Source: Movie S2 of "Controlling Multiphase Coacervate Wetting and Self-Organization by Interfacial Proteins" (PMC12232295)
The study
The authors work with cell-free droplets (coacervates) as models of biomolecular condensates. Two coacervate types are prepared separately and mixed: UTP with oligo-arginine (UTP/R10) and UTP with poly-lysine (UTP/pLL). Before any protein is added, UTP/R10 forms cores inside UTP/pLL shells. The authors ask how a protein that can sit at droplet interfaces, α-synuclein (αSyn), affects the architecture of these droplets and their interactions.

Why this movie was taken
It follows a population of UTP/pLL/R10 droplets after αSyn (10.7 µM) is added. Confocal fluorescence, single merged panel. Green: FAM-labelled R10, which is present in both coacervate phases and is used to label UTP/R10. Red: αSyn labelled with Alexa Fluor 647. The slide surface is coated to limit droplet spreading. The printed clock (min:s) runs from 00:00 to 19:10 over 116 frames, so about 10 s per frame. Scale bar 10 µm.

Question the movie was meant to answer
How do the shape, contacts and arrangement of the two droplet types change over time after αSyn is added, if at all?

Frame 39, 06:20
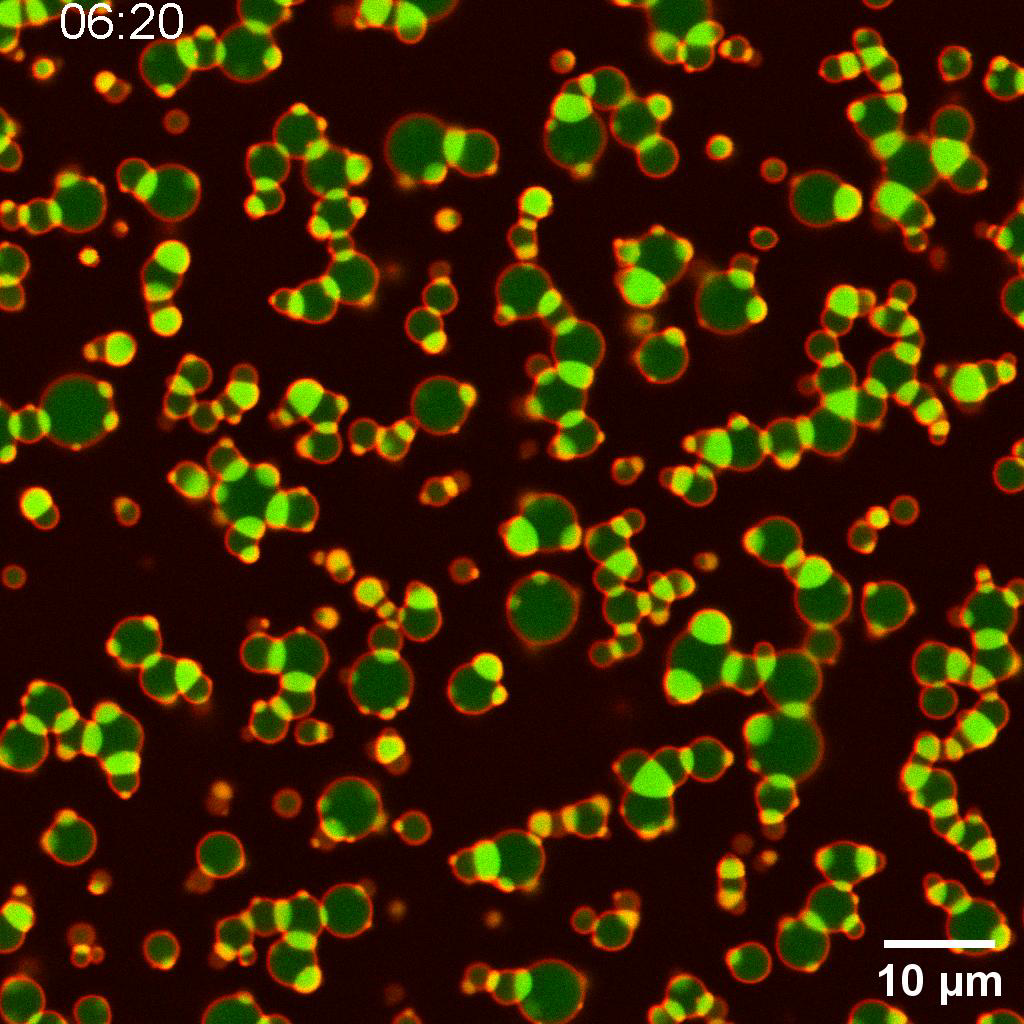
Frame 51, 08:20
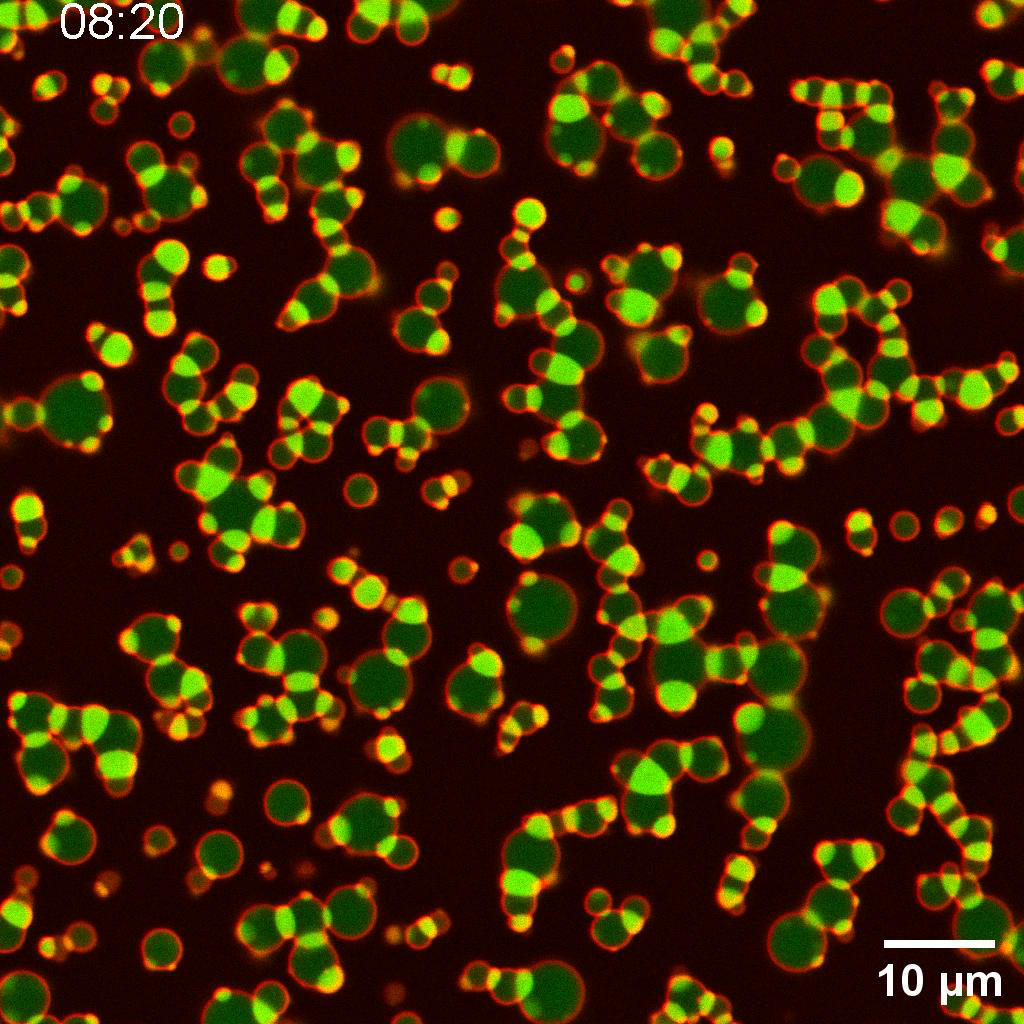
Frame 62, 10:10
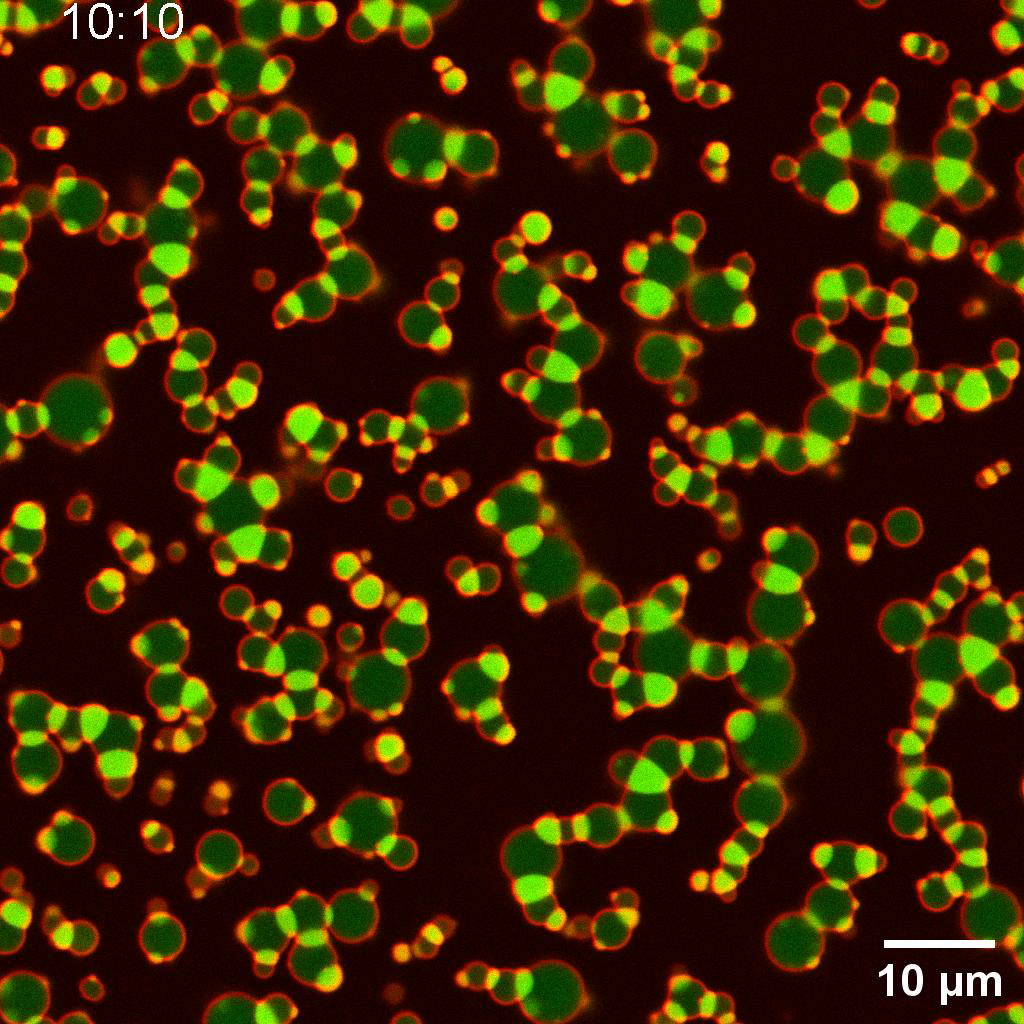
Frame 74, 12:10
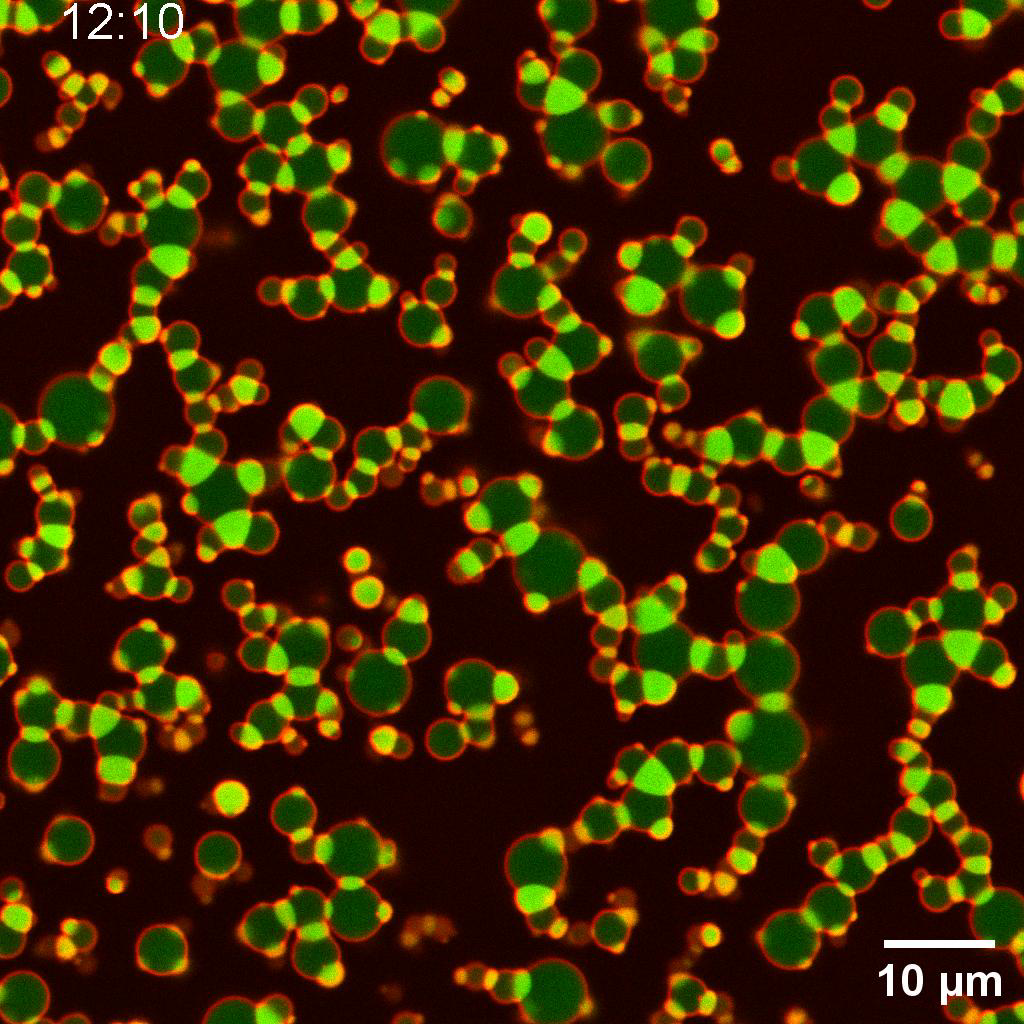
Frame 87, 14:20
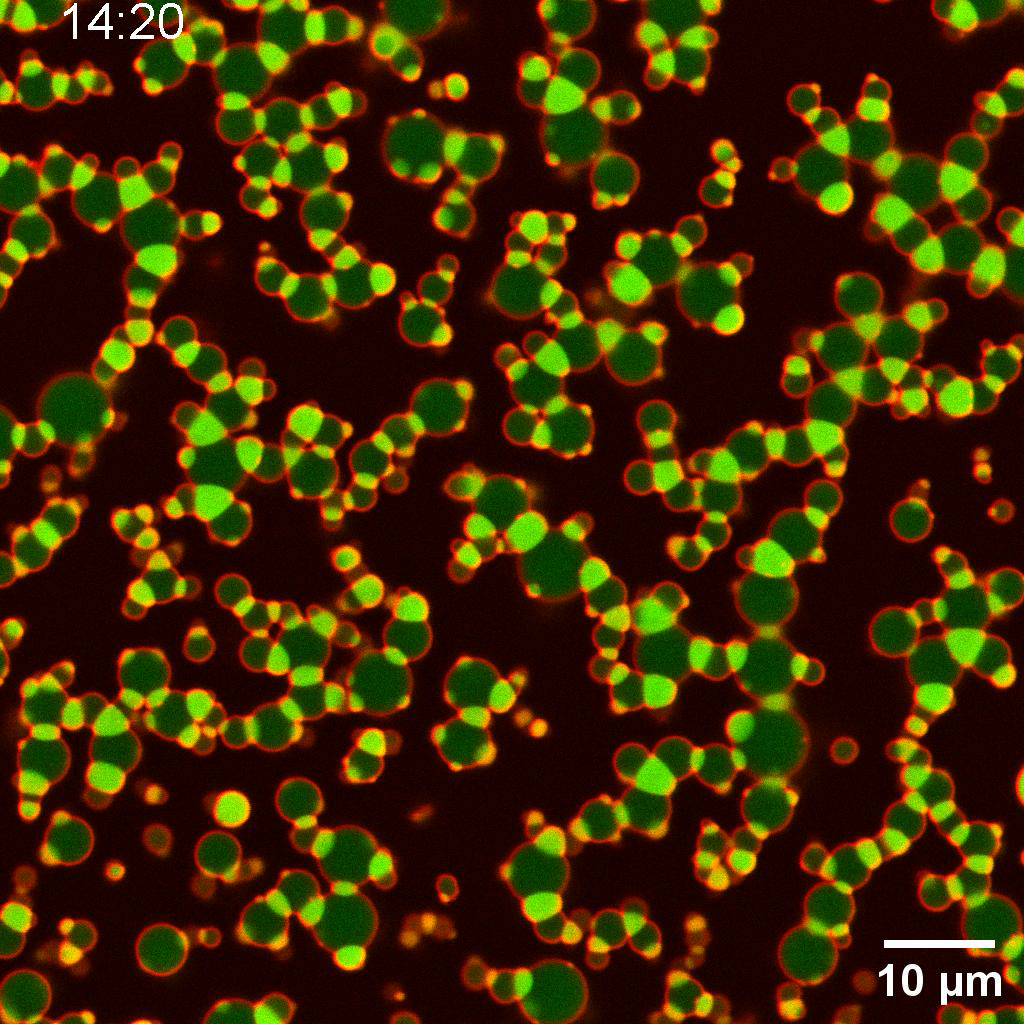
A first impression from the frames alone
Two large UTP/pLL droplets appear to touch directly for about 6 min without coalescing. Seen: a small UTP/pLL linker lies between them at 07:00 and is gone by 07:40. The two droplets then abut with only a thin boundary and no obvious UTP/R10 lens in plane until about 13:40. A dim UTP/R10-like bridge shows at the joint by 14:10. Elsewhere like phases fuse within 10 to 20 s. Inference: either an αSyn-coated film kept like droplets apart, or a thin or out-of-plane UTP/R10 lens or collar separated them all along. The first option would be direct evidence of an αSyn barrier between like UTP/pLL surfaces, which the notes leave open. The later bridge favours a hidden lens but does not exclude a film.

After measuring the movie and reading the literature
Like droplets touch for minutes without merging
Two protein-coated droplets of the same liquid stayed in apparent contact for about six and a half minutes without merging, but only for the first minute or so can the picture show that none of the other liquid lay between them in the imaged plane.

What cannot be settled comes first. The movie has no depth data and no αSyn-free contact. Whether a lens of the second liquid sat above or below the plane, and whether αSyn caused the delay, are both untested. This is 1 pair in 1 movie.

The observation itself holds. A small UTP/pLL bead between two larger UTP/pLL droplets is lost between frames 44 and 45. The top droplet grows from about 21 to 24 px and the middle one does not, so the bead most likely merged upward. The two survivors then stay rim to rim for 40 frames, about 6.5 min, without merging. They drift together and the gap between their inner edges stays at 10.5-13.6 px.

The claim of a contact free of R10 is much weaker than the first reader's account. In 7 of 40 frames, mostly the first minute, green at the joint matches what two abutting rims predict. In 31 of 40 it is more than 15 counts too high, against 114 for the final bridge, and it rises steadily through frames 46-69 (r = 0.93). In 58-69 the excess lies on both sides of the joint, so glare from the nearby cap does not explain it. αSyn is about 1.5-1.6 single rims there, above one coat and below two. Either a film came first and R10 gathered later (0.45), or R10 was at the joint all along, just out of plane (0.4).

The ending is clearer. An R10 cap beside the joint disappears between frames 85 and 86, a centred bridge appears and the droplets move apart by about 0.35 µm. Wicking of that cap is an inference; in-plane R10 totals vary (7,310 to 10,287). The bridge therefore does not show that a lens had been hidden from the start.

Three pairs in the same movie merged quickly in spite of their coats, so the coat is no absolute barrier and this pair's delay may be chance. None of 6 other long contacts viewed was as clean.

The paper already says that αSyn retards coalescence and that like droplets can fuse. Fig. 2b shows this joint without comment, and Fig. S3 shows the field only after the bridge formed. Protein coats that hinder coacervate fusion are known (PMC12147158). What remains new is the timed history of one contact. A z-stack of fresh contacts, and pure UTP/pLL pairs brought together with and without αSyn, would decide it.

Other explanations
1. Hidden R10 lens or wedge at the joint from the start, out of plane: 0.4. For: weak green in 31 of 40 frames, near-central in 58-69; R10 of the old linker-middle lens must have gone somewhere after frame 44; at least 3 other contacts carry visible R10 at or beside the joint. Against: no excess at 46-51 (-11 to 5 counts); the visible bridge widens the gap.

2. Thin R10 layer in plane, below resolution: 0.08. For: R10 also carries red. Against: green at or below prediction in 46-51.

3. Not truly touching, or held apart by other chain links: 0.05. Against: unresolved rims, joint drift, constant gap.

4. Artefact (splice, bleaching, display): 0.02. Frame differences are smooth and interior green is steady.

Slow film drainage with no αSyn role is a version of the best explanation, not separable without an αSyn-free control.

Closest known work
PMC12232295 (source, opened): same movie. Already states that αSyn retards coalescence and that like droplets can fuse. New: the time course of one like-like contact.

PMC12147158 (nearest other paper, passages opened): surface proteins, including a GFP fused to a charged αSyn region, stabilise polypeptide coacervates against coalescence. Same principle; different coacervates, population stability rather than one contact, no second phase.

PMC11053090 (passages opened): αSyn adsorbs on pLys/pGlu coacervates and masks their positive charge; no touching pair.

PMC12424167, PMC8316449, PMC8758715 (search listings only): surface-active proteins or clusters on condensates.

Left as new: one timed, non-merging UTP/pLL pair that ends as a bridged chain link.

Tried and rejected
Automated search for low-green like-like contacts gave 23 candidates; it admits R10-flanked and out-of-focus pairs, and 0 of the 6 viewed were as clean, so the count is not used. Automated volume-jump search gave 7 fusion candidates; some involve focus or identity swaps, and only one was kept by eye. A first αSyn integral had an axis error, replaced by checks. Withdrawn from my first draft: that spacing changed only when R10 entered the joint (it also shifts at frame 70), and '1.5-1.9 rims' as evidence for two coats, since its upper end includes the R10 cap. The linker being squeezed out of plane was rejected in favour of fusion.

